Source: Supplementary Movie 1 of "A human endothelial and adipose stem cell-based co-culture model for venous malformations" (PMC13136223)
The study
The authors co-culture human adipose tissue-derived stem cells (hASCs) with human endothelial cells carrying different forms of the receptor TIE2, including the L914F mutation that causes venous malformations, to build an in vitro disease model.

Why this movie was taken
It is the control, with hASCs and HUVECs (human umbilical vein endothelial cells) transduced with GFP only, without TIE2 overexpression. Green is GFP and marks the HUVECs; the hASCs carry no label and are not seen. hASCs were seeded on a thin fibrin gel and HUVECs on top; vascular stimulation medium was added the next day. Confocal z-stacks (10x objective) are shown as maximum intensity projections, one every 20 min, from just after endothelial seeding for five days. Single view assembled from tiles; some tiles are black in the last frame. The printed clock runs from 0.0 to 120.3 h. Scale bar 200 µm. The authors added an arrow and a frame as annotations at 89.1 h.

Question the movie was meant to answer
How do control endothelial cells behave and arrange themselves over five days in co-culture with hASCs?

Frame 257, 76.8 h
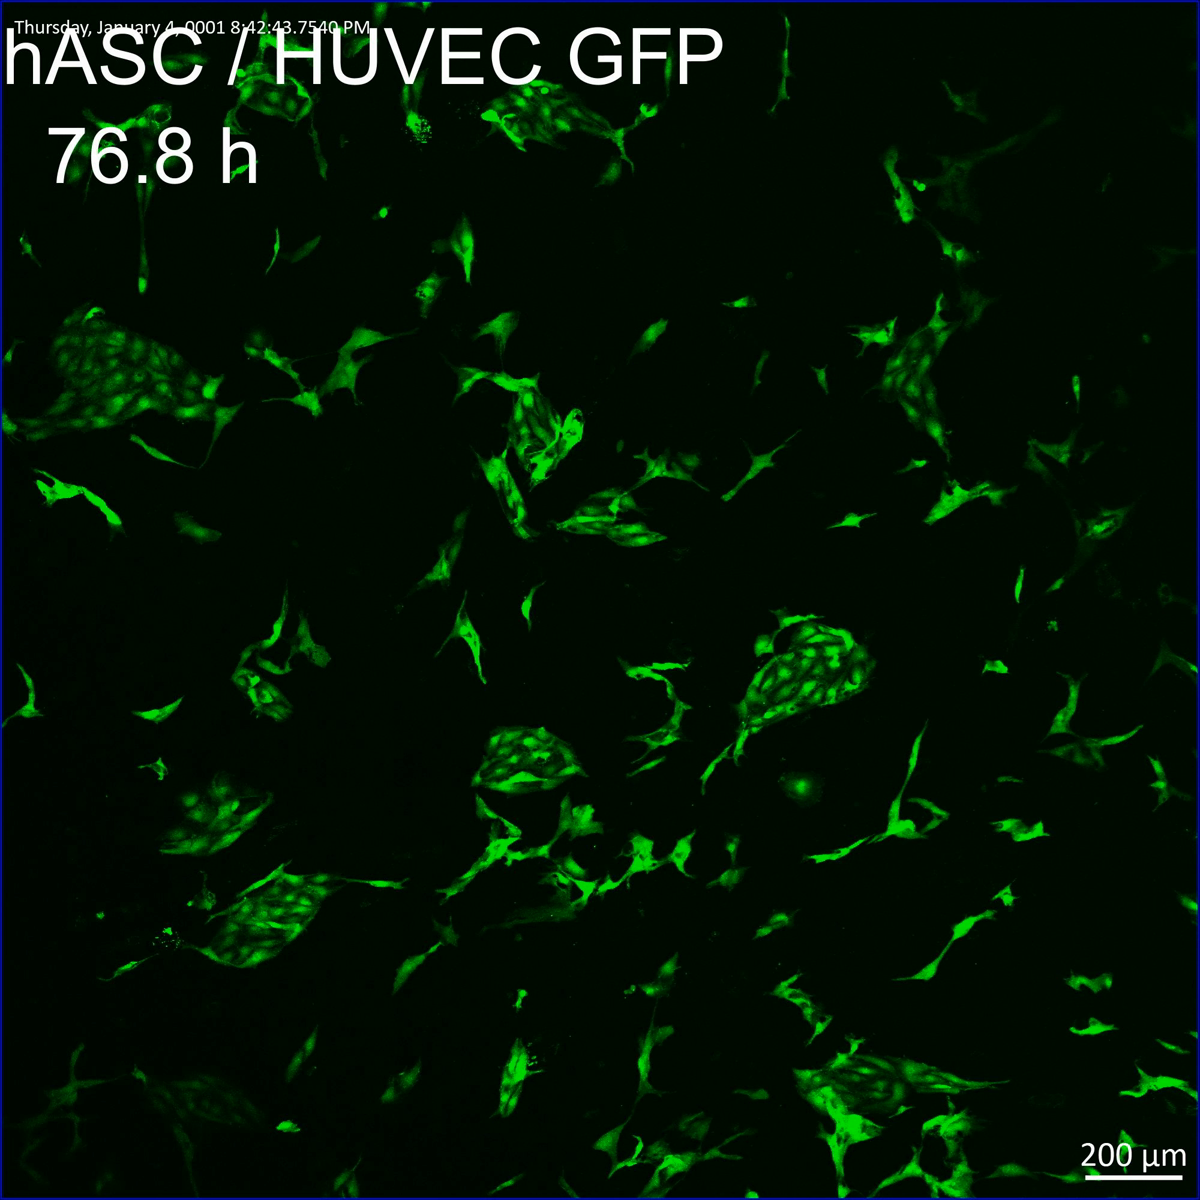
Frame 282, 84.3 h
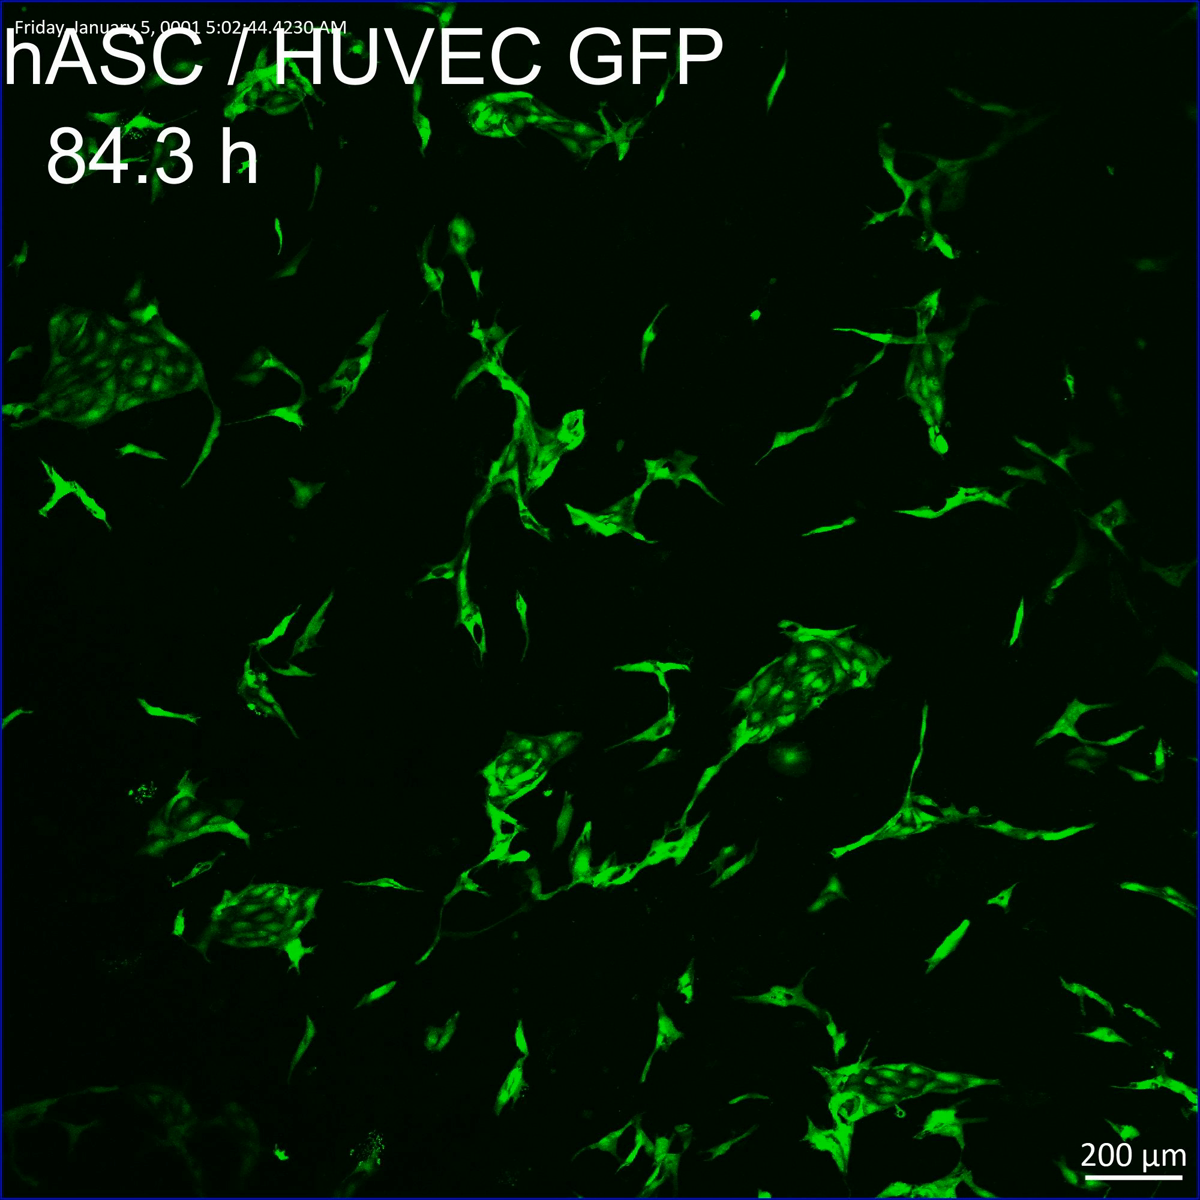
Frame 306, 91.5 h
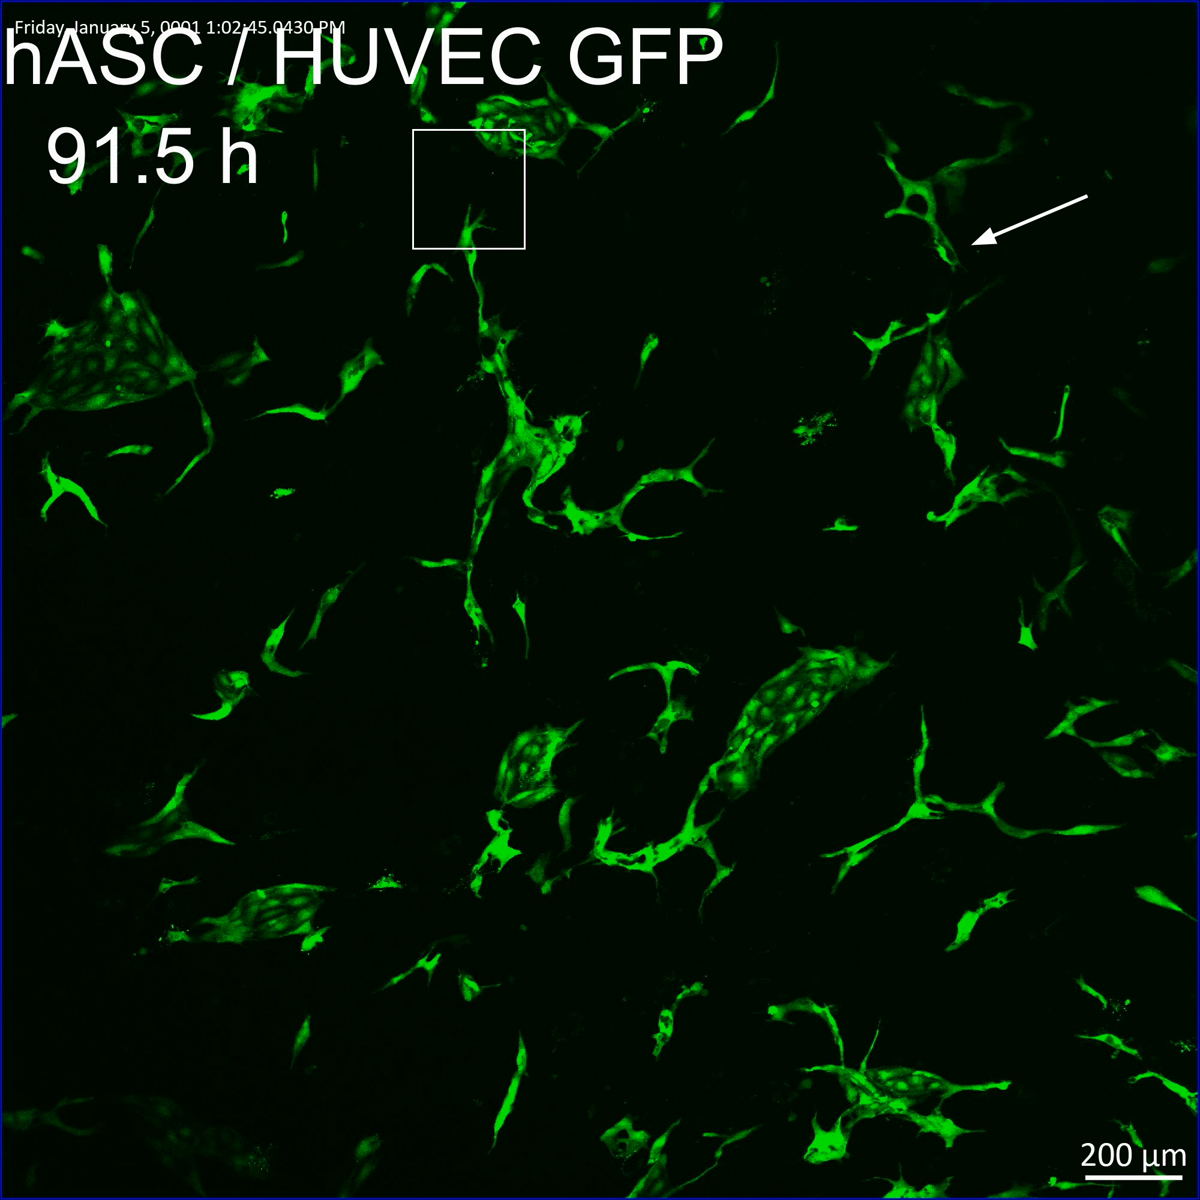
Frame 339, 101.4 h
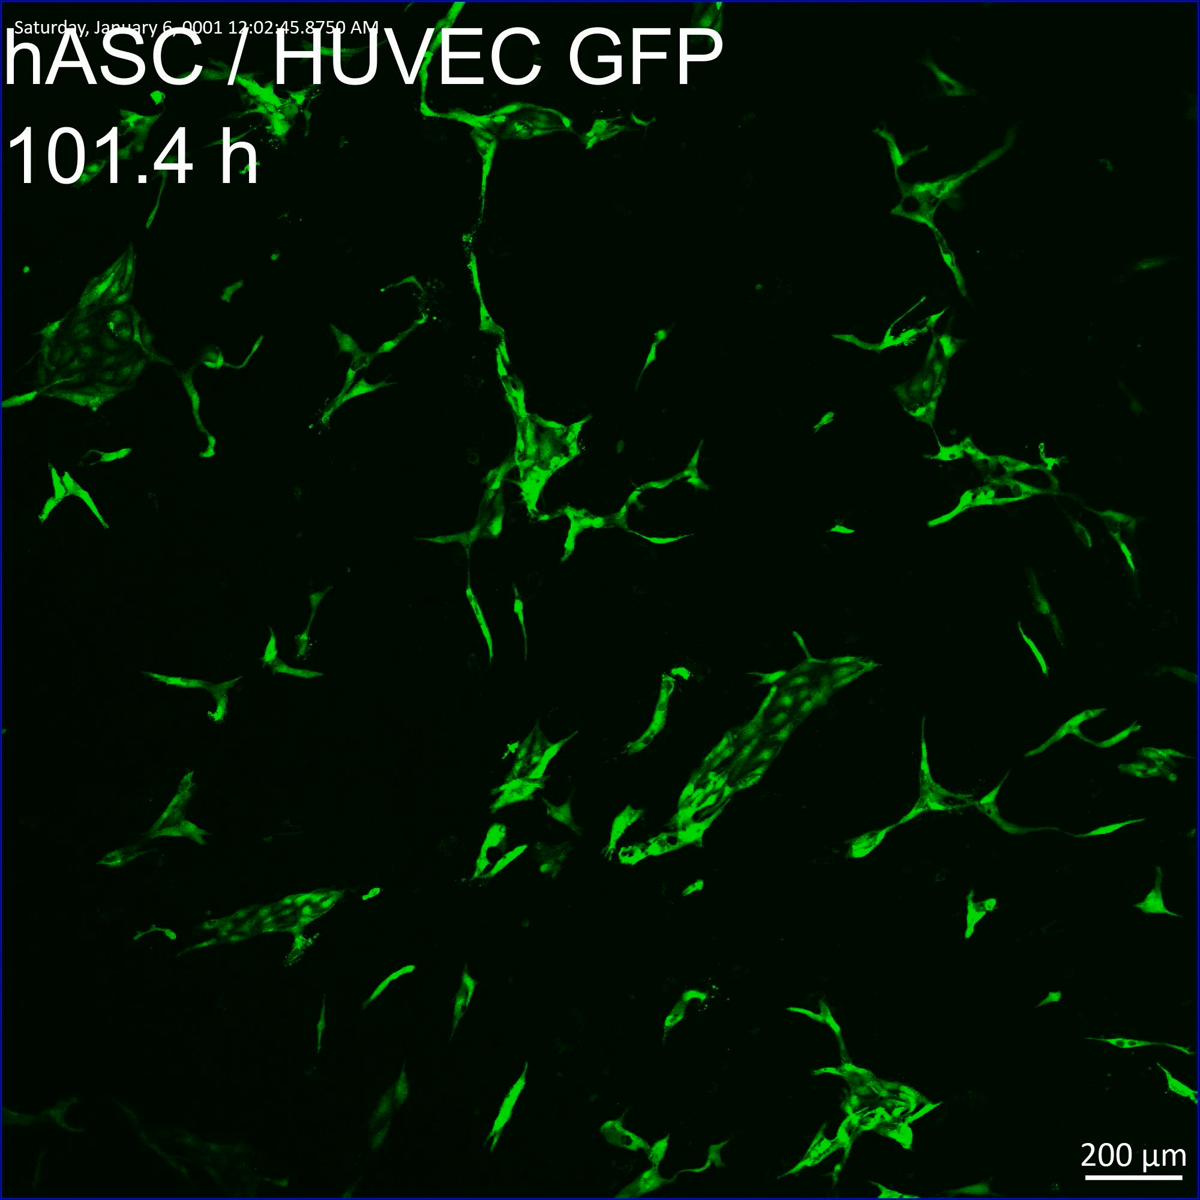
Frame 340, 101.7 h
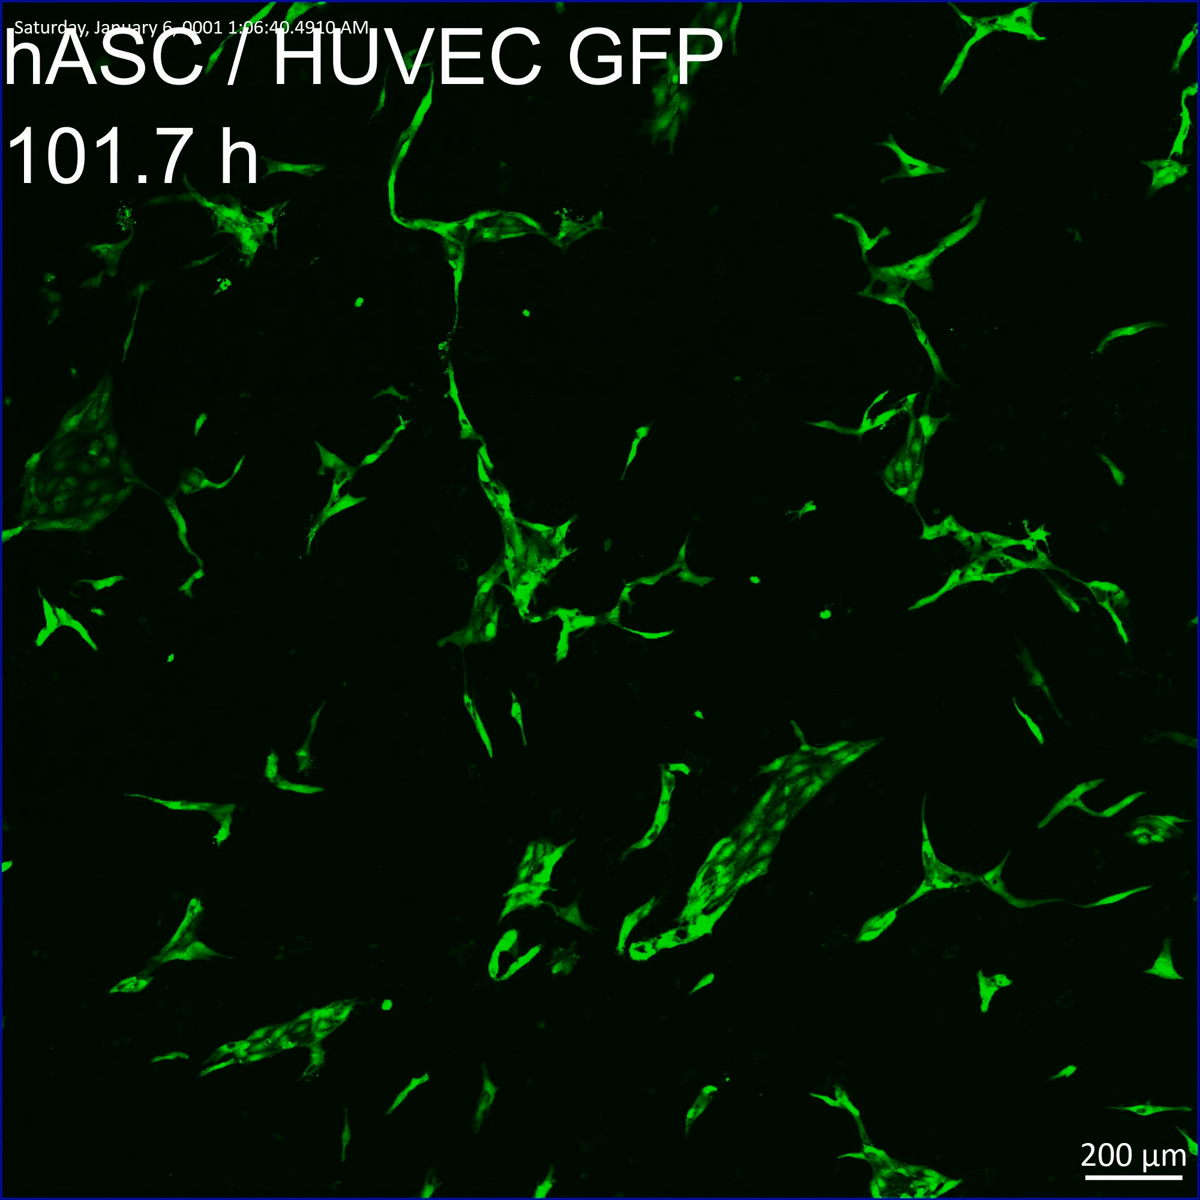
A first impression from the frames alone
The fate of a contracting island appears to follow its anchor points: anchored sheets become cords, a freed sheet rounds up. Seen: the core narrows into a strip after its tail meets the cord below (about 77-98 h). The upper-right dome, linked above and below, draws out into a slender cord between about 106 and 113 h. The far-left island loses its tail and side link and instead shrinks into a rounded, then ragged mass. Known: contractile sheets held at their ends narrow, while unanchored ones round up. Inference: one shared contraction may give either a cord or a compact mass depending on boundary links, so islands would be cord precursors rather than failed networks. Only three islands support this.

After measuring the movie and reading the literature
Blood-vessel cell islands shrink into cords or clumps
In one five-day movie, most sheets of human blood-vessel cells shrink, some into narrow cords and one into a clump, but no stable relation was found between their visible ties to neighbouring cells and the shape they end with.

Between about 82 and 120 hours most control endothelial sheets shrink: 19 of 23 island-intervals lose area. The first reader picked three islands and proposed that boundary links decide whether a sheet becomes a cord or a clump. The shapes are real; the link rule did not hold up as a general statement.

Against my own reading first. With a better link detector and the first window tried, islands with two or more links elongated in 5 of 7 cases and others in 0 of 12. That favours the reader. But four other choices of start and end frames gave 14 of 28 against 22 of 43, and a smaller island radius or stricter link length also removed it. These windows overlap, and the detector still misses fine threads, so the rule is unsupported rather than excluded. Movie 2 adds only five usable cases.

The named islands also differ from the description. The core's jump in elongation is partly fusion with the cord below, and that cord soon parts from its other neighbours; the strip then loses 37% of its area and 10% of its length without lasting green ties at its ends. The dome's lower thread is missing for part of its narrowing. The far-left island lost over a quarter of its area while still linked, then became rounder after two links parted, but kept a contact at the field edge.

Of four islands with no detected link at 102 hours, two keep a strip shape and two become rounder. A central node with three links stays compact. So losing links does not by itself round an island, nor do links guarantee a cord. I also drop my earlier idea that shrinking sharpens an existing axis: without fusion, elongation rises in 5 of 19 and falls in 11 of 19. The lower-left island is ambiguous, because it was linked when the window began.

What is seen is area loss, fusion and shape. Contraction, hidden grip by hASCs or fibrin, and guidance by their alignment are inferences; single-cell directions match near the core but not everywhere, and some cell loss is likely.

The paper already reports cord-like assembly in this movie and endpoint networks in Figs 2 and 3; the images of Fig. S3 could not be opened. The nearest work opened is a cell-matrix model giving cords or clusters. What remains new is small: single-island histories. Link cutting, labelled hASCs and many fields would be needed.

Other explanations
1. Visible links decide cord versus clump (about 20%). For: 5/7 v 0/12 in the first window; far-left island rounds further after losing links; top island with three links gains AR 2.02 to 2.49. Against: 14/28 v 22/43 in other windows; core strip and lower-left strip keep their shape with no detected links; central node with three links stays compact, AR 1.87 to 1.75; dome narrows partly during a gap. The lower-left island is ambiguous: two links at f275, the right contact intermittent after about f284, the left neighbour breaking up at about f303, with elongation 2.25 to 3.23 mostly after that. I no longer count it as a clean counterexample.

2. hASC/matrix alignment sets the axis (about 20%). For: near the core at f275 single cells point at 41 deg (order 0.70, n=8), strip 42-47 deg; near far-left no shared direction (order 0.04, n=7). Against: at f342 the far-left order is 0.52 (n=9) and the lower-left only 0.18 (n=7), direction 42 deg against a strip at about 16 deg; hASCs are unseen.

3. Cell loss or departure rather than contraction (about 10% as main cause). For: summed GFP of core falls 12.4 to 9.8 and lower-left 5.1 to 2.9 before f340; debris beside islands. Against: far-left summed GFP 6.3 to 6.9 while area nearly halves. Saturation, depth and bleaching confound this.

4. Display, focus or stage artefact (about 5%): changes run continuously between jumps.

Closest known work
PMC4133044 (opened, passages), nearest: model of endothelial cells pulling on matrix, where elongation 'self-enhances' from an initial anisotropy and stiffness decides clusters, networks or sprouts. Same: cords or clusters from one mechanical system. Differs: simulation, no hASCs, no link histories.
PMC13136223 (source, opened, passages): same movie, cord-like assembly; no island fate.
PMC2528254 (opened, passages): model and allantois explants in which contact inhibition gives cords and its loss gives islands. Differs: no anchoring rule.
PMC3795364 (opened, passages): HUVEC/fibroblast co-culture forms clusters or cords depending on VEGF and inhibitors. Differs: endpoints.
PMC6308197 (search result only): shrinking rod microtissues in non-adherent moulds. Differs: not endothelial.
Left as new: only the history of a few single islands, including two strips that keep their shape without detected links.

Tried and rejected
First link scorer gave a null (n=27) but missed links visible by eye and kept a fused core in the sample; dropped. The improved scorer was validated on the far-left island (2 and 3 links at f310 and f320; 0 at f342 although a thin side thread is still visible, so it still misses fine links). Its positive result failed on changing the time window. A reversed-time check kept only 3 cases and says nothing. My earlier claim that islands sharpen their axis was contradicted, and the lower-left island as a clean counterexample was withdrawn. Dome tracking failed. First registration run gave no output.

